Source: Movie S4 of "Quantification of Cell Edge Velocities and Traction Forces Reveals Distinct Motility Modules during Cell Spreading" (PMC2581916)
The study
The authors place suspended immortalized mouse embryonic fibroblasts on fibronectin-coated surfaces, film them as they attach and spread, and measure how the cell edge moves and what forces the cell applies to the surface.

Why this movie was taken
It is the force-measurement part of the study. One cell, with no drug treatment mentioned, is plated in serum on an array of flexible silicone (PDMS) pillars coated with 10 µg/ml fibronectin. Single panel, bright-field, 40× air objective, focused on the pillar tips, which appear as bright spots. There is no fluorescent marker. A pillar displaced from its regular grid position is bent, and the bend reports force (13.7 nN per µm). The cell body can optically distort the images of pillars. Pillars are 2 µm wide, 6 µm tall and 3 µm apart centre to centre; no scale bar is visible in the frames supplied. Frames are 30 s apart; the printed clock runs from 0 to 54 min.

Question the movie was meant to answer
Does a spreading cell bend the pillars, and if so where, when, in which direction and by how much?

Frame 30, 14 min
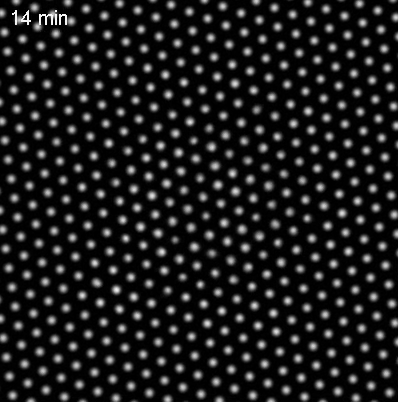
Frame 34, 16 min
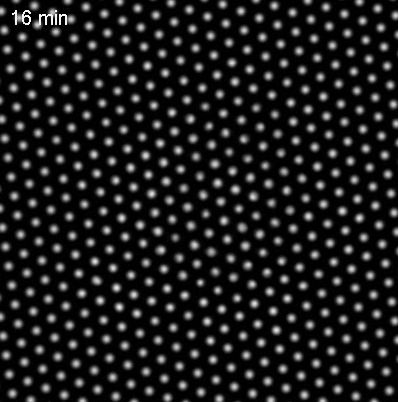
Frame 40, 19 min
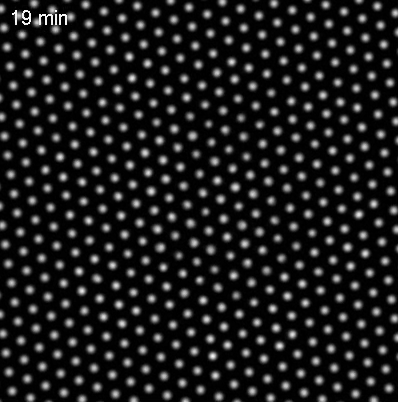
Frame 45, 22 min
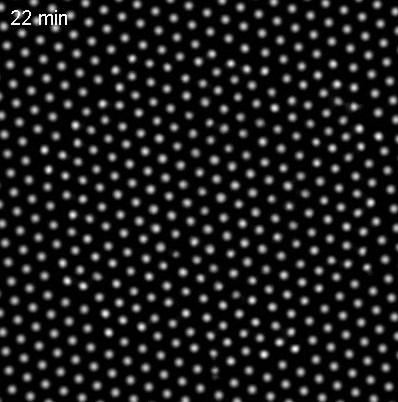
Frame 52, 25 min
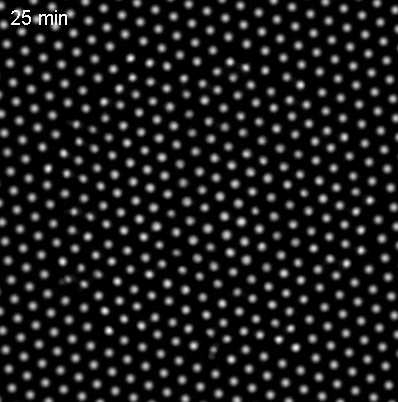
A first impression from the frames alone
Traction rises almost together around the whole perimeter after a few minutes of weak, scattered pulling. Seen: weak leans appear one by one from about 17 min. Most edge posts then pass half of their final bend between about 20.5 and 21.5 min on every flank, with no obvious sweep from one side. Many edge tips become clean and sharp as they shift. Inference: opposite edges are some 50 µm apart, so a cell-wide cue is more likely than independent maturation of each contact. Membrane tension rising as spreading slows, a RhoA pulse or calcium could each do this. An alternative is that the radially symmetric edge met equivalent posts at the same time, so equal adhesion ages gave equal onset times without any global signal.

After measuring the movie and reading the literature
A spreading cell's edge suddenly pulls all round
About 20 minutes after landing, one spreading mouse fibroblast went from weak, scattered pulls to strong inward pulling around its outermost rim within about one to two minutes; the authors already plotted this jump and proposed a cell-wide switch, and further in the pull rose several minutes later.

What triggers the pull cannot be tested here: there is one cell, one traction movie, 30 s between frames and no drug or signalling reporter. What can be tested is the timing.

A fibroblast dropped on flexible posts first flattens with little pulling, then pulls hard. Tracking each post, with untouched posts steady to 0.013 µm, confirms the first reader for the outer rim. Inward movement per half minute rises about fivefold and peaks in the intervals centred on 20.75 and 21.25 min in 8 of 8 sectors, with no leading side. Of posts more than 22 µm from the centre that ever pull firmly, 35 of 60 take their fastest step at 20.5-21.5 min. Nearer the centre only 11 of 64 do. Those inner posts reach half their pull near 25 min as the ring of traction moves inward from about 23 to 18 µm. Weak leans come first: 31 of 60 outer posts had moved 0.12 µm before 20 min.

The reader's alternative was equal adhesion age. Against it, a fixed delay after each post was first disturbed would put at most 18% of outer posts in any one minute; 58% were seen. Step timing follows radius (partial rho -0.41) but not arrival once radius is held (0.02). For it, or for a related rule, posts covered early took part less often, 2 of 9 against 13 of 17 for the latest. My earlier statement that the step was independent of arrival came from posts selected for moving then, and is withdrawn. A preference for young or edge-near adhesions remains possible. Arrival is also only a proxy, an optical or weak-pull change, not a visible membrane.

Simultaneity does not itself prove a spreading signal. During the burst each quadrant gains 45-67 nN at its rim and only 4-13 nN is offset by its own inner posts, while the whole-cell vector sum stays near zero. Load is carried across the cell, so flanks must rise together whatever started it. The paper raises improved force transmission across the cell too.

The source paper already shows the jump and its all-round pattern (Fig. 6), calls it the P1-to-P2 transition, and proposes RhoA-kinase myosin activation or membrane tension, with calcium also named. Movie S2 shows by eye a similar all-round slowing of the edge, without force data. The finding is real but largely printed; what remains is per-post timing in a single cell.

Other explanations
1. Force balance or force transmission across the cell (20-25% as the main cause; also compatible with the best explanation). From 20.0 to 21.5 min the rim gains 45-67 nN inward per quadrant, inner posts in the same quadrant offset 4-13 nN, and the net vector is 24 of 545 nN. Load is carried across the cell, so flanks must rise together whatever started it. The paper itself raises improved transmission of force from one side to the other. Against a one-sided start: no earliest sector, but 30 s sampling could hide one.
2. Equal adhesion age on a symmetric edge, or a per-post clock (about 5-8%). For: cell nearly isotropic; weak leans follow arrival weakly. Against: fixed-lag prediction 18% against 58%, and partial correlation with arrival 0.02. A rule that only young or edge-near adhesions respond is not excluded: participation rises with late arrival.
3. Optical lensing (under 3% for the burst). It does produce the apparent inward pattern before 14 min and slow inner drift up to 19 min, but not a late rim-confined step.
4. Drift, focus or repeated frames (under 1%). Far-post displacement 0.013-0.014 µm in frames 37-49; no duplicated frames.

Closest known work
PMC2581916 (source; passages, figure and tables opened): same cell, same jump, same global hypotheses and force-transmission idea; lacks per-post timing. This is the nearest known result. Left as new: only the per-post timing test and the quadrant balance, from one cell.
PMC3728925 (Pietuch and Janshoff 2013; passages read): AFM on spreading MDCK II cells, cortical tension near zero then rising to a plateau within about 30 min; same low-then-high idea, no traction map.
PMC4728310 (PTP1B; passages read): RhoA-myosin repressed early in spreading, with later RhoA activation cited from earlier work; same proposed mechanism, no pillar timing.
Not opened: PMC3167546 and PMC1305492, which I recalled as Gauthier 2011 and Reinhart-King 2005; leads from memory only.

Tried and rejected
Withdrawn from my first report: "independent of arrival, with 1 to 8.5 min lags". It rested on 50 posts chosen because they moved at 19.5-22.5 min; without that selection early-covered posts join less often. Half-rise over all rim posts mixed the rim with later inner posts. Time of maximum speed in any direction was dominated by release and slip at 23-30 min, so inward speed was used. Brightness as arrival proxy triggered mostly at 18-22 min and probably reports bending. Summed absolute displacement before 20 min mixes lattice error with lensing, so early absolute forces are not trusted. Literature searches gave no per-post onset study.

